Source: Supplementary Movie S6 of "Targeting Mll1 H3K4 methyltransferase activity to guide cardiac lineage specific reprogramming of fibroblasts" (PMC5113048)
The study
The authors use viruses to deliver three cardiac transcription factors, Mef2c, Gata4 and Tbx5 (MGT), to mouse fibroblasts, aiming to turn them into induced cardiomyocyte-like cells (iCMs). They test how chromatin regulators, and small molecules that inhibit them, affect this conversion.

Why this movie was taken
It belongs to a pair using neonatal cardiac fibroblasts instead of embryonic fibroblasts as starting cells. The companion culture received MM408, an inhibitor of the Mll1-WDR5 interaction; this one is captioned 'without treatment', understood as MGT without MM408. It was filmed at 4 weeks. It is a single panel that looks like transmitted light; no fluorescent marker is described for it, and the orange-brown tone is not said to report anything. There are 149 frames; frame interval, magnification and scale are not given, and no clock or label is visible in the frames supplied. No individual structure is identified by the paper.

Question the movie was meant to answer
Do any cells in this culture contract spontaneously, and if so where, how many and with what rhythm?

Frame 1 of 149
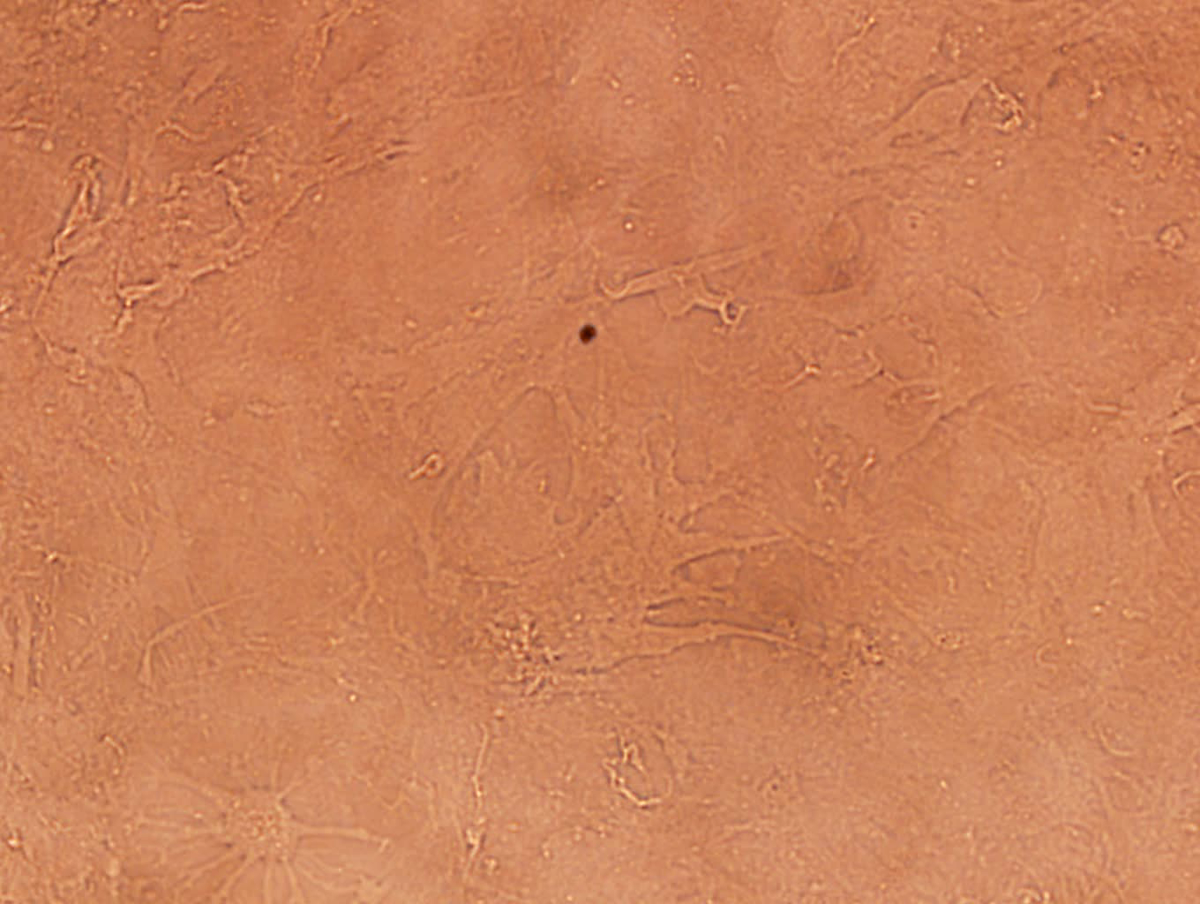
These neonatal mouse cardiac fibroblasts have carried Mef2c, Gata4 and Tbx5 for four weeks, long enough for some to have moved toward a heart muscle fate. The three factors bind cardiac enhancers and promoters and cooperate to switch on sarcomere, calcium-handling and ion-channel genes, but fibroblast chromatin resists. Mll1, with WDR5, places activating H3K4 methylation, which may help sustain the non-cardiac programme; this culture, without MM408, leaves that activity uninhibited. A converted cell beats only if the parts work together: membrane depolarisation and calcium release drive actin-myosin shortening, then calcium is pumped back and the cell relaxes. Gap junctions could spread the beat, and passive neighbours would be tugged along.

At this moment the cells form a dense, nearly continuous sheet, so flat that refraction at their edges supplies most of the contrast. Spindle-shaped and branched cells lie over or among the spread ones, one cell or small cluster sends long processes out from a granular centre, and granular patches probably mark stressed or dying cells. No striations are resolved, and shape alone cannot separate iCMs from fibroblasts or myofibroblasts. A still frame cannot show beating; the test is whether any site shortens and recoils repeatedly while surrounding cells stay put.

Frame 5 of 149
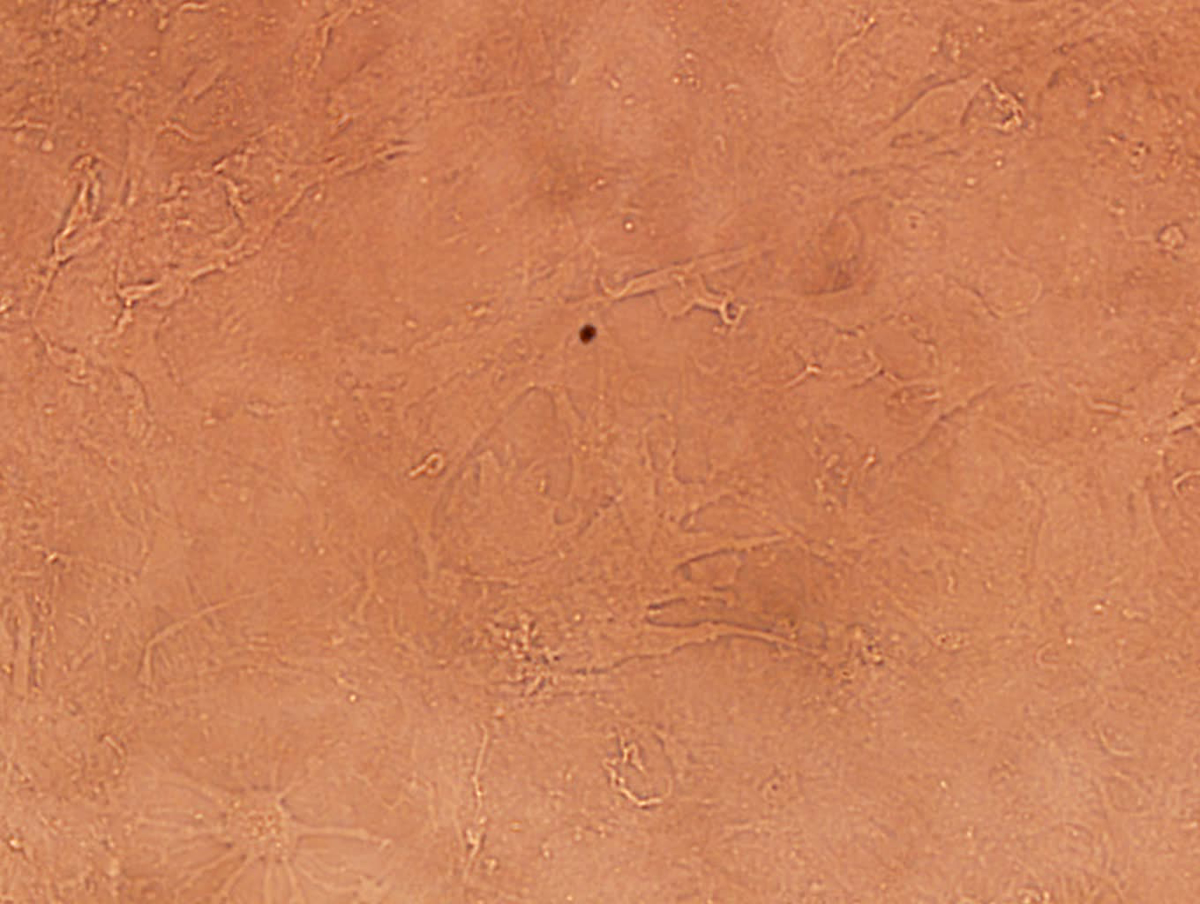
The central group of tapered cells contracts and relaxes within these five frames, so at least part of this culture beats spontaneously. At frame 1 the group is drawn in; over frames 2 and 3 it lengthens, at frame 4 it shortens again, and by frame 5 it has begun to let go. The forked tips move toward the granular patch they point at while that patch moves toward the tips, closing the gap by about 1-2%. Opposite movements like these cannot come from a shift of the whole dish, and the radiating cell or cluster stays put.

A fast pull followed by a slower return fits a calcium-triggered twitch: calcium lets myosin engage actin, then calcium is pumped back and elastic neighbours and adhesions restore the length. Fibroblast stress fibres hold steady tension and would not cycle this quickly. The contracting unit is therefore probably one iCM or a coupled cluster, although sarcomeres and calcium are not visible and the frame interval is unknown.

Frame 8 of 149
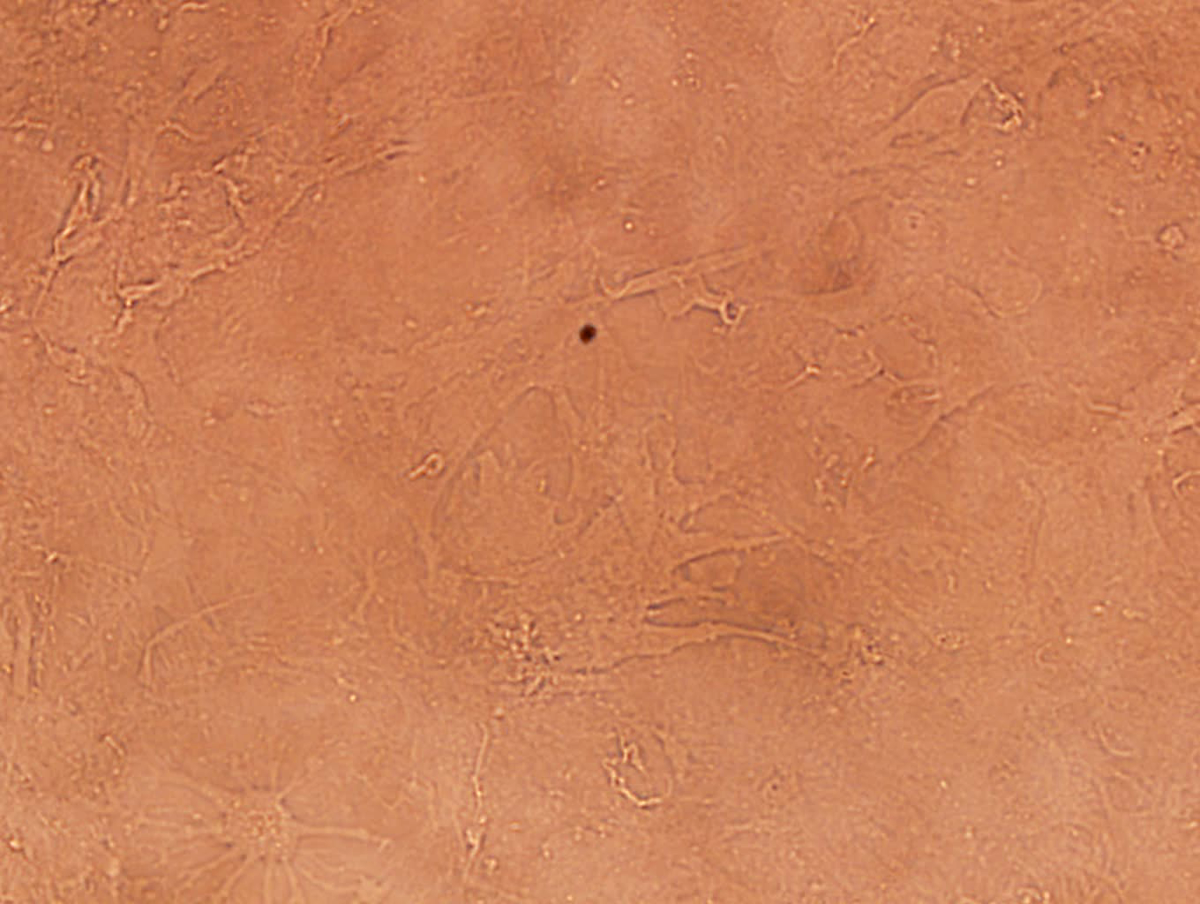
The central group completes its relaxation and then contracts again, its third shortening since filming began. Its forked tips ease back by frame 6, start inward at frame 7 and are pulled in at frame 8, about four frames after the previous beat.

The granules act as passive markers of that force. The patch in front of the tips moves toward them, while the patch on the far side of the group moves the same way as the tips, so both are drawn toward a place between the tips and the first patch. The shortening is therefore probably generated there, in flat cytoplasm with few sharp outlines, and the conspicuous tapered cells are largely being pulled. Force could reach them through cell junctions, shared matrix or the substrate. Since the whole group moves within the same frame, these images cannot tell mechanical pulling from electrical spread through gap junctions.

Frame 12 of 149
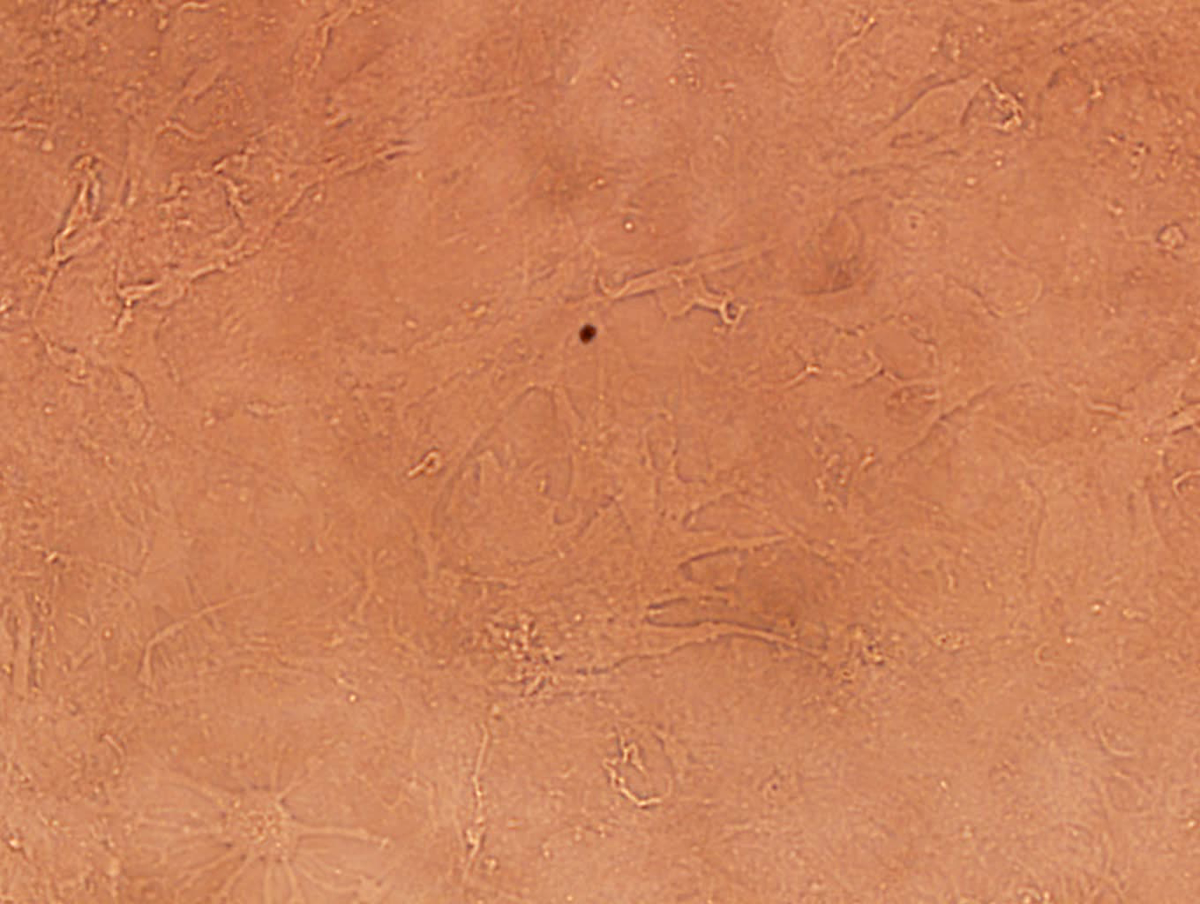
The central group contracts twice in close succession and then starts to lengthen. It is already short at frame 8, releases only partly at frame 9, shortens again at frame 10, and by frame 12 has let out most of the pull. The second beat thus begins before the first has fully relaxed. In heart cells this can happen when a new trigger arrives while cytosolic calcium is still falling, so some myosin remains engaged; here that is an inference from movement alone.

The tapered cells keep their outlines while shifting together, which suggests they are carried by the contracting unit rather than each shortening on its own. The radiating cell or cluster and the cells far from the group remain still, so the beat is local. Slight changes in edge sharpness alone add nothing, because inward movement and recoil are what identify the twitch.

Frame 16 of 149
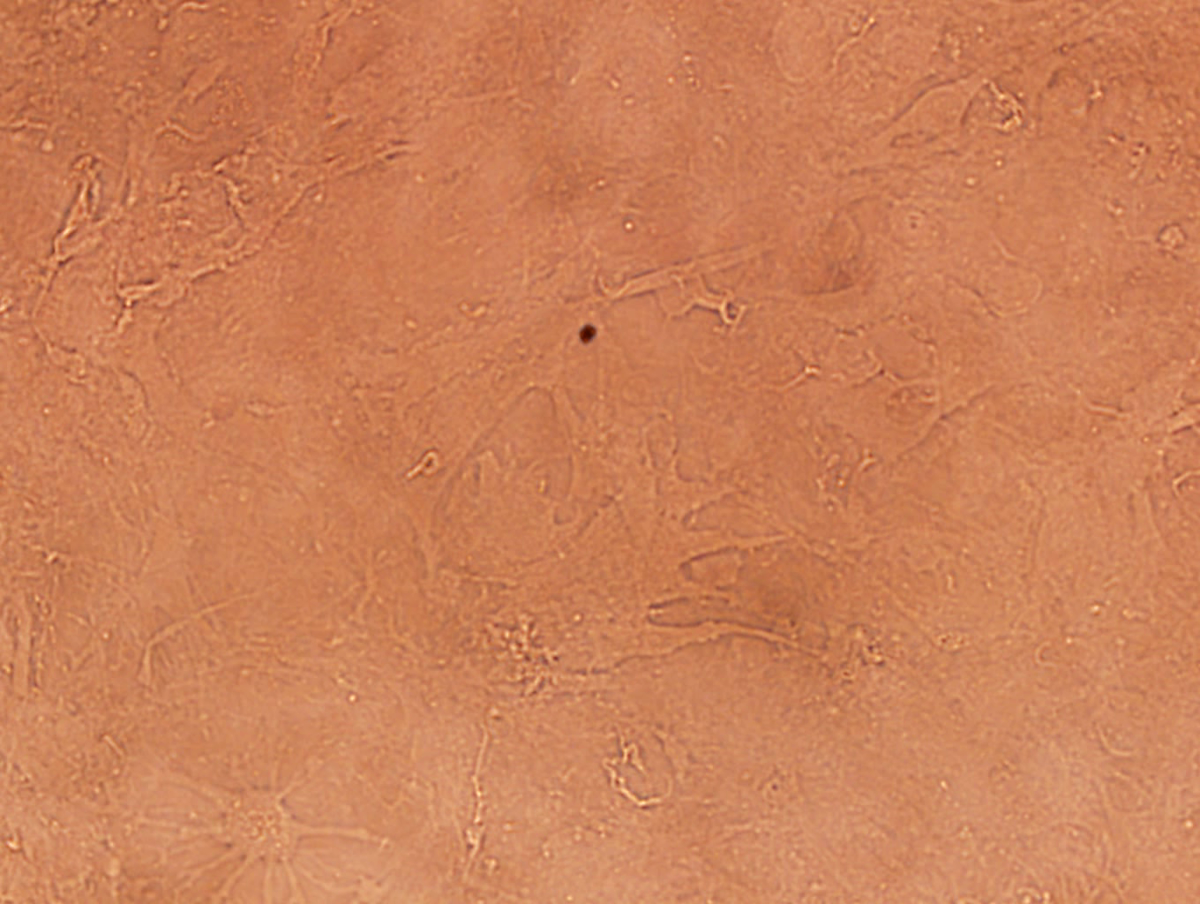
The central group finishes relaxing and enters a pause. It hesitates very slightly at frame 13, then its forked tips settle outward over frames 14 to 16 while the granular patch in front of them backs away, reopening the gap between them. No new contraction starts in these frames, unlike the run of beats two to four frames apart before it.

This quiet stretch is the relaxed phase of a beating unit, with few myosin heads engaged and neighbours and adhesions pulling the tissue back to its resting length. The pause probably means that the trigger failed to fire on schedule. Immature pacemaking or slow recovery of calcium stores and ion channels could each do that, and the images cannot choose between them. Away from the group the sheet is under steady tension and does not move.

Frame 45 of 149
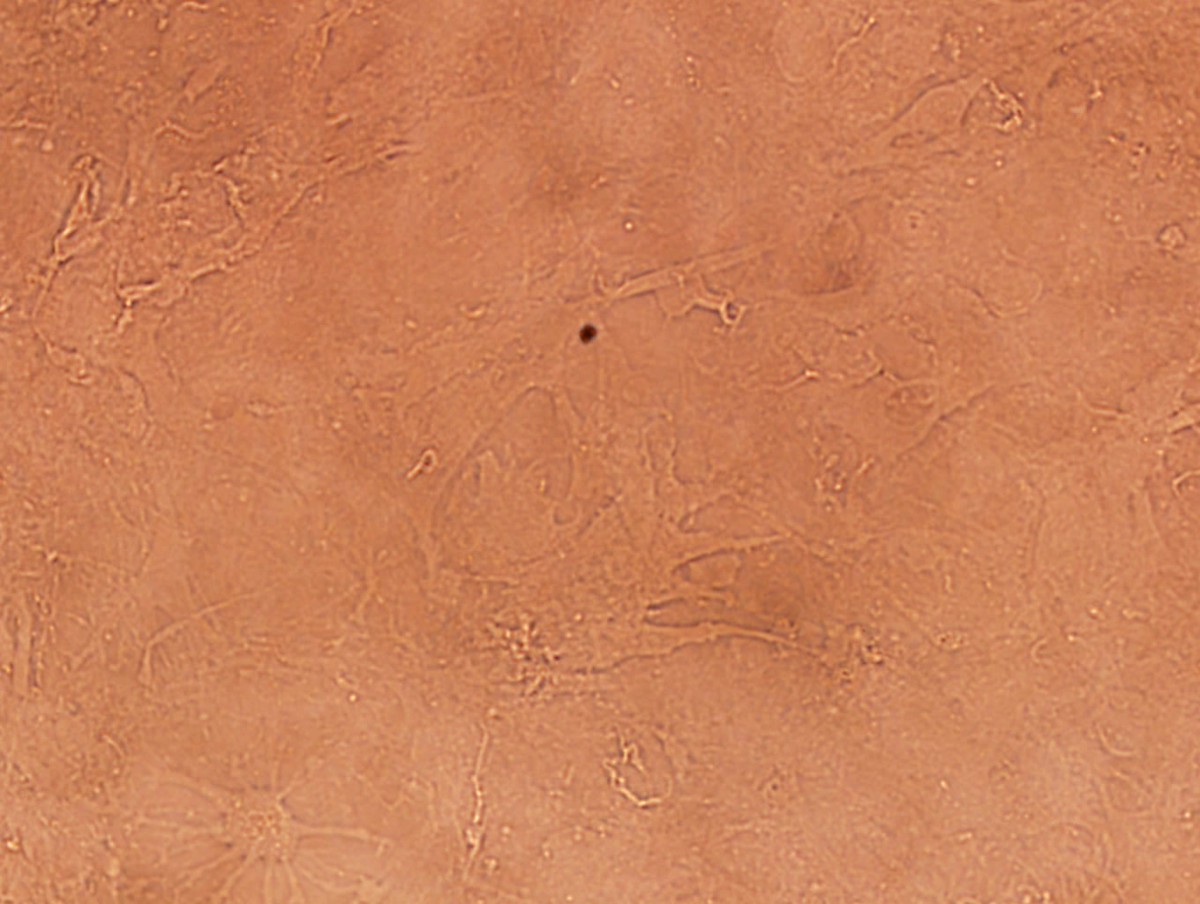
The central group resumes beating after its pause and now runs more evenly. It stays relaxed until frame 20, then contracts at about frames 21, 26, 30, 34, 38, 42 and 45: seven beats, mostly three to five frames apart. At frame 45 it is in a contracted state, so the forked tips lie nearer the granular patch they point toward, and that patch has been drawn toward them as well.

The regular run suggests a pacemaking process within the unit, probably spontaneous calcium release or membrane depolarisation that resets after each twitch. Most beats draw the tips in by a similar amount, so the contractile machinery recovers well between them. The linked chain of small cells beyond the group is pulled weakly toward it in the same frames, whereas the radiating cell or cluster does not respond. Only one contracting focus is visible.

If this were ordinary video rate, four frames per beat would mean more than six beats a second, improbably fast for iCMs; the frames are probably spaced wider than that.

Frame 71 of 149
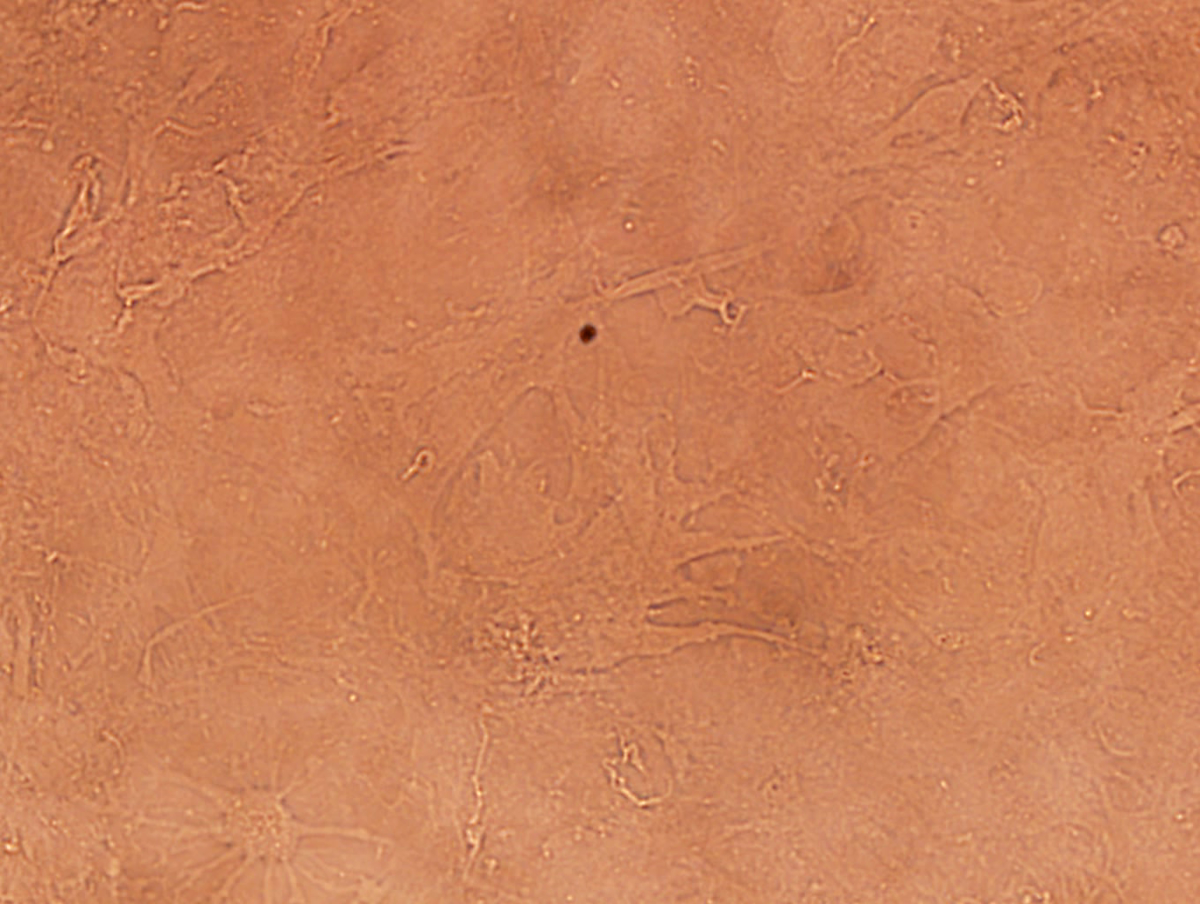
The central group quickens, pauses and starts again, so its rhythm is irregular. It contracts at about frames 48, 51 and 53, with the beats crowding together and relaxation between them becoming less complete. It then lengthens and rests from about frame 55 to 59, and contracts again at frames 60, 64 and 70. At frame 71 it is part-way through relaxing.

The early, small beat at frame 53 probably started before calcium handling had recovered. The rest that follows resembles the earlier pause, which also came after two closely spaced beats. A premature discharge that resets or suppresses the pacemaking process would give this pattern, but movement alone cannot prove it.

The small looped body beside the broad, flat cell sits slightly farther from the middle of the sheet than before. Its slow shift does not follow the beats, so it is a separate process, perhaps a motile fragment, a retracting process or a loose remnant carried by fluid.

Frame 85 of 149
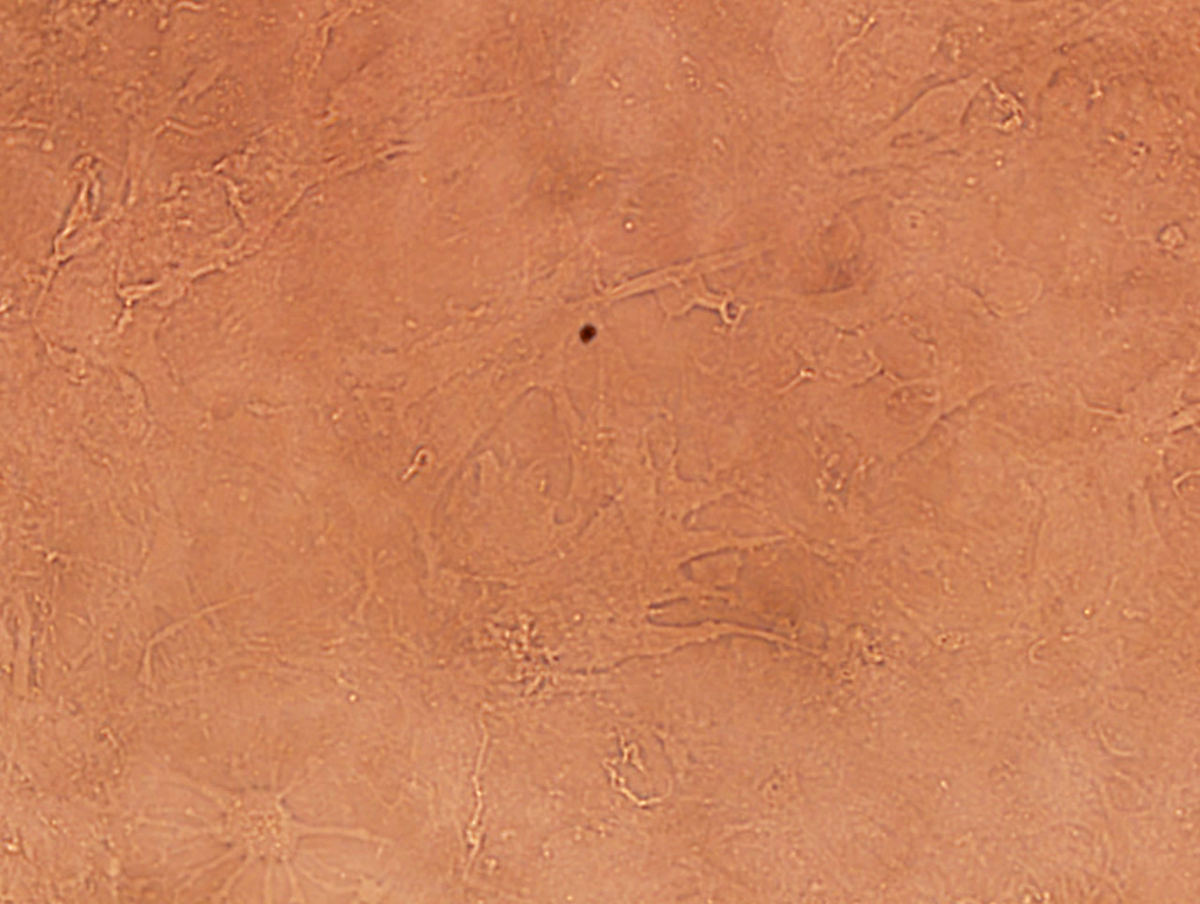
The central group keeps beating, with contractions at about frames 74, 77 and 81, then a smaller one at frame 83 that begins before relaxation is complete. By frame 85 it has nearly lengthened again, which is why the forked tips lie further back toward their own cell bodies. Their position reflects the phase of the beat rather than a lasting retraction.

The pull spreads beyond the group and fades with distance. The linked chain of small cell borders and the granular cluster below it are drawn toward the contracting unit in the same frames, while the branched body next to the shaded patch moves only slightly and the radiating cell or cluster not at all. A decline like this is what attachment to a shared sheet would produce, so these neighbours need not be contracting themselves. Gap-junction coupling with weak active shortening is not excluded. The small looped body hardly moves over this interval and takes no part in the rhythm.

